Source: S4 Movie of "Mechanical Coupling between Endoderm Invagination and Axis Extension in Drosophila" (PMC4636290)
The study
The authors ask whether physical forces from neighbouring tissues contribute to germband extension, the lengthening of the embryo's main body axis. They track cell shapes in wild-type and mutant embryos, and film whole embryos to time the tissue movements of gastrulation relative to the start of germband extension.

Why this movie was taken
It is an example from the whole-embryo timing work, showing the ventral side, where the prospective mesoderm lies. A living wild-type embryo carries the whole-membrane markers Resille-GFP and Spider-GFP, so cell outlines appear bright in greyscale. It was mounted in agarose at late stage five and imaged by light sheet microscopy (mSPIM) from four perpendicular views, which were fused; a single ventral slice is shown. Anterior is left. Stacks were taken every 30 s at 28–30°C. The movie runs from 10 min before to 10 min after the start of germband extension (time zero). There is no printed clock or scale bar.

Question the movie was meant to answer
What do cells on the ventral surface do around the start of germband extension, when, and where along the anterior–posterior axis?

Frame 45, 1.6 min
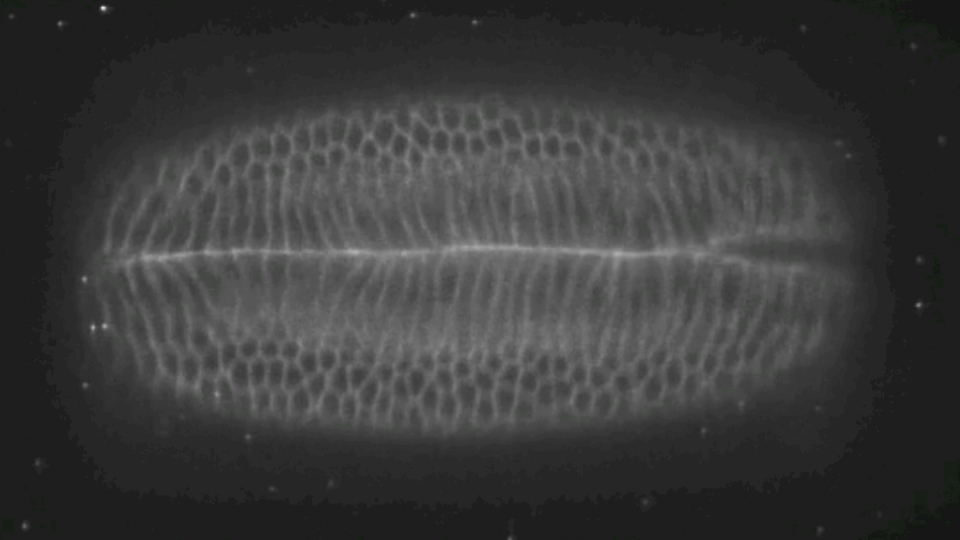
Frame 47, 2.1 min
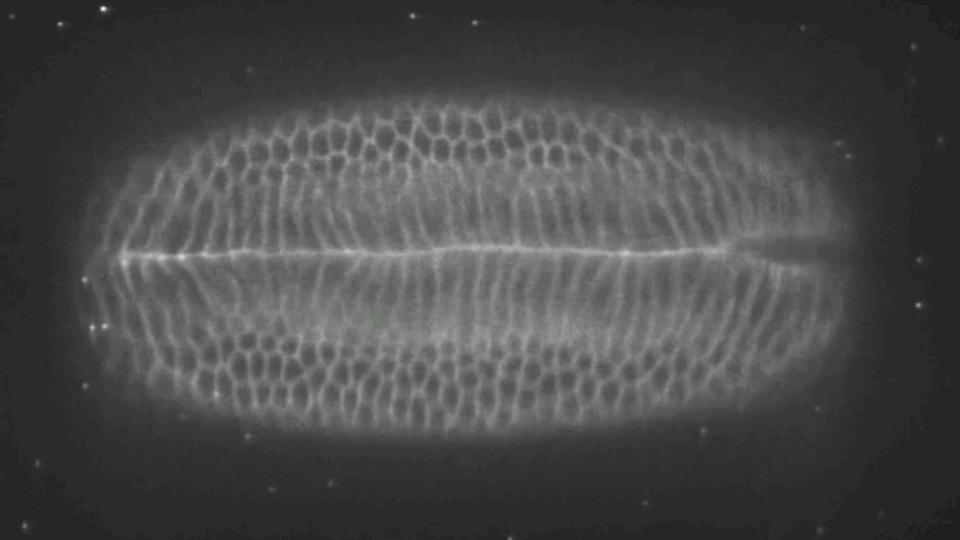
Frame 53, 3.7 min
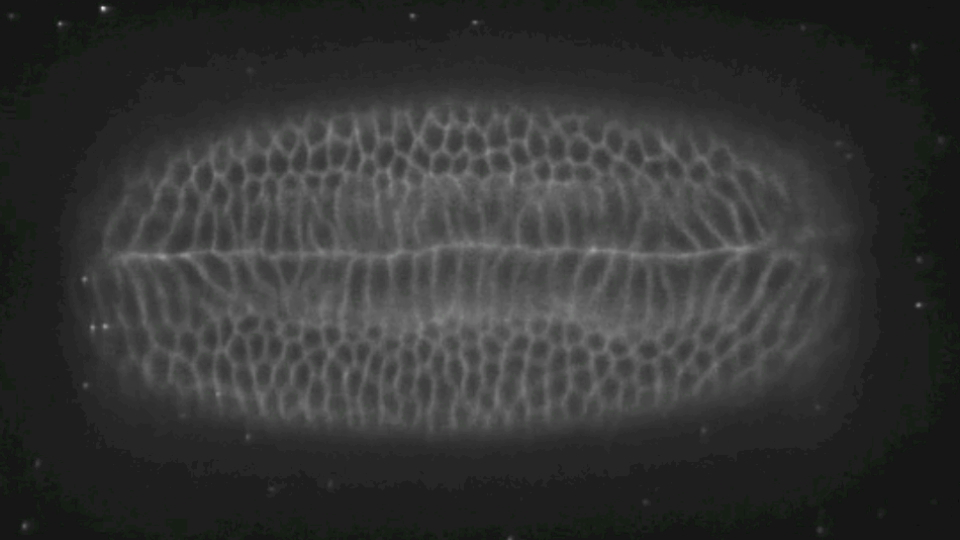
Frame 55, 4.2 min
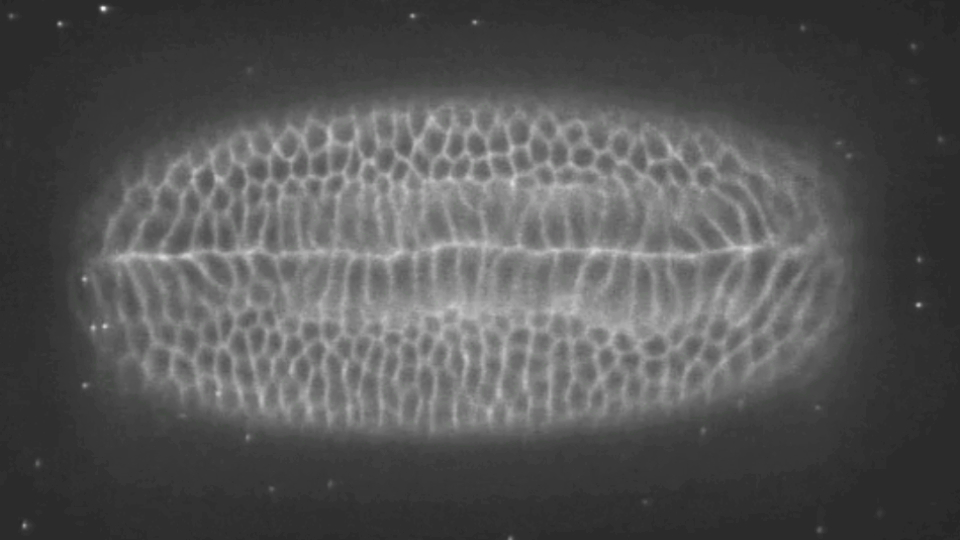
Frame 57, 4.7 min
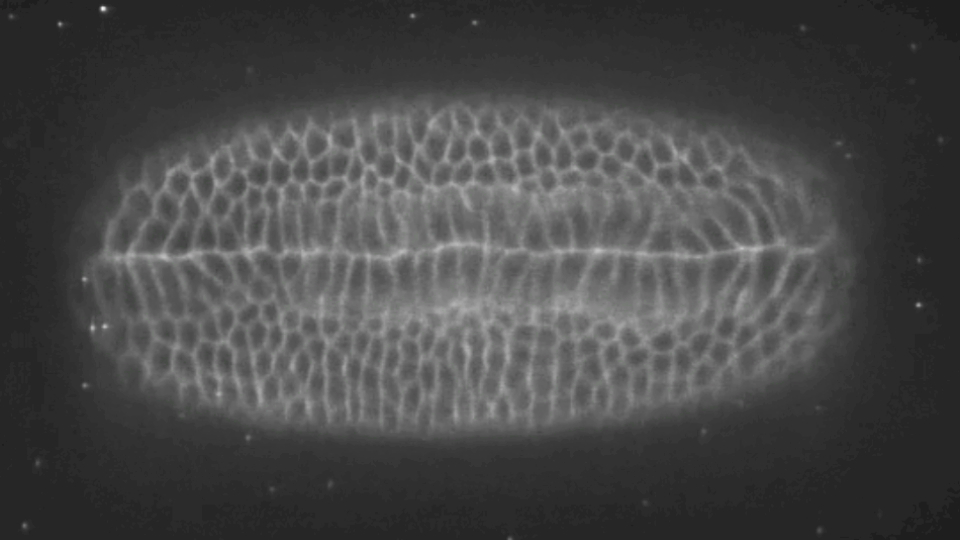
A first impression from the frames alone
Transverse stretch ends abruptly at one cell boundary instead of fading outward. Seen: very long cells beside the seam abut polygonal cells, most sharply at about 3.7–4.7 min. Inference: the long cells, probably mesectoderm, may be mechanically softer, or may absorb nearly all the strain and so shield the germband. Otherwise they are simply nearest the pull. Haze over their outer ends means a second, tilted row could be hidden.

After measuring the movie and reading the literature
Long seam cells give way quickly to compact cells
Just after a fly embryo folds its future muscle inside, very long cells flank the closing seam and give way to rounder cells within about one to one and a half cell widths, but in one flat optical slice this could be a tilted surface rather than a sudden end of stretching.

Two tests that the explanation needs could not be run: a z-stack of this embryo to measure cell tilt, and a marker of cell identity. The nearest proxy, a wider edge in the paper's projected movie, did not come out in favour.

As the mesoderm is swallowed and the embryo's two sides meet, cells flanking the seam look like planks lying across the body axis, beside small polygonal cells. This is real on both sides. The band is about 80-85 px wide per side at 2.1 min, about 60 px at 4.7 min and 30-39 px at 10 min. Pooling 14 windows of this one embryo, elongation falls within 1.1-1.4 cell widths at frames 49-57, most tightly at frame 57, with a drop well above pre-gastrula and twist controls. At frames 45-47 it falls over 2.7-3.0 widths, and individual windows are rarely as sharp as one cell, 5 of 39 readings. So 'narrow' holds for part of the interval; 'at one cell boundary' does not, because the edge is a blurred strip about one cell wide, with further small profiles emerging from it in the one patch tracked. Elongation rises again further out, but part of that rise precedes the pull.

Why so sharp? A single optical slice (3 µm steps) would cut cells leaning into the furrow lengthwise and cells past its shoulder across. Projected wild-type S1 shows staggered, tapered long cells and usually a shallower drop, yet its edge width, 1.0-2.25 cells, overlaps that of this movie, with wide uncertainty. I hold slice geometry at about even odds, and a real step at an identity border at about one in three.

Mesectoderm identity is plausible, since those cells meet at the midline, but is unmarked here. Softness was not measured. Complete shielding of the germband is contradicted: germband cells stretch in DV for 5-7 min, not so in twist, and a later study finds that stretch graded from ventral to lateral. By eye, at 10 min, long cells line the seam in 5 of 5 wild-type and 0 of 5 twist anterior views.

A compact lateral sheet beside elongating ventral cells is already described. The source paper leaves out mesectoderm and, in the figures I opened, never plots shape by row. What remains new is narrow: whether strain steps at the mesectoderm-ectoderm interface, which this movie cannot settle.

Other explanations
1. A real step in DV strain at an identity border (mesectoderm/ectoderm). About 35%. For: narrow fall in pooled profiles (14 windows, frames 49-57), both sides, edge cells nearly constant in the one tracked patch, S1 not clearly wider. Against: 2.7-3.0 cells wide at frames 45-47; haze; no marker; S1 cells staggered.
2. Softer mesectoderm absorbs nearly all strain and shields the germband. About 5%. Against: germband cells, mesectoderm excluded, do stretch in DV in the first 5-7 min and not in twi for that early signal; PMC11081494 finds a ventral-to-lateral gradient. Partial shielding is untested.
3. Smooth decay over many rows with no step. About 10%: fits frames 45-47 and much of S1, not frame 57.
4. Display or duplicate-frame artefact. Under 1%.

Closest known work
PMC11081494 (opened): nearest. Ectodermal DV strain rate against distance from the mesectoderm, falling from ventral to lateral, nearly abolished in twist. Same pull and axis; mesectoderm excluded, so no value on the seam side of that border. What is left as new: only whether strain steps at the mesectoderm-ectoderm interface.
PMC4846315 (opened): lateral cells move as a compact cohort with aspect ratio largely unchanged while peripheral mesodermal cells elongate; lateral cells stiff. Same kind of contrast, different stretched cells. Its dorsal border was mechanically sharp yet changed shape over 4-5 cells.
PMC12951602 (opened): mesectoderm from the two sides meets at the midline; an actomyosin boundary with ectoderm forms after mesectoderm divides. Later stage; no early shape profile in the passages read.
PMC9262390 (opened): oriented midline divisions relieve tissue strain; no row profile in passages read.
PMC4636290: source. Wang 2017 and Yu 2021, cited in these, were not opened.

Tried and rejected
First-draft verdict 'artefact' (65%) withdrawn: the S1 comparison did not show a wider edge. Watershed in the S4 haze splits long cells and in S1 splits some too, so aspect values inside the bands are approximate. Seam finder in checks locked onto the lower haze ridge; re-anchored in checks. Optical-flow back-tracking collapsed at the rim; template tracking used (correlation 0.89-0.95 at frames 45-68). Per-window edge widths are non-specific in controls. Wall-peak counts are too close to noise to prove one row. S1 is posterior, oil-mounted, E-cadherin and later-closing, so an imperfect match.

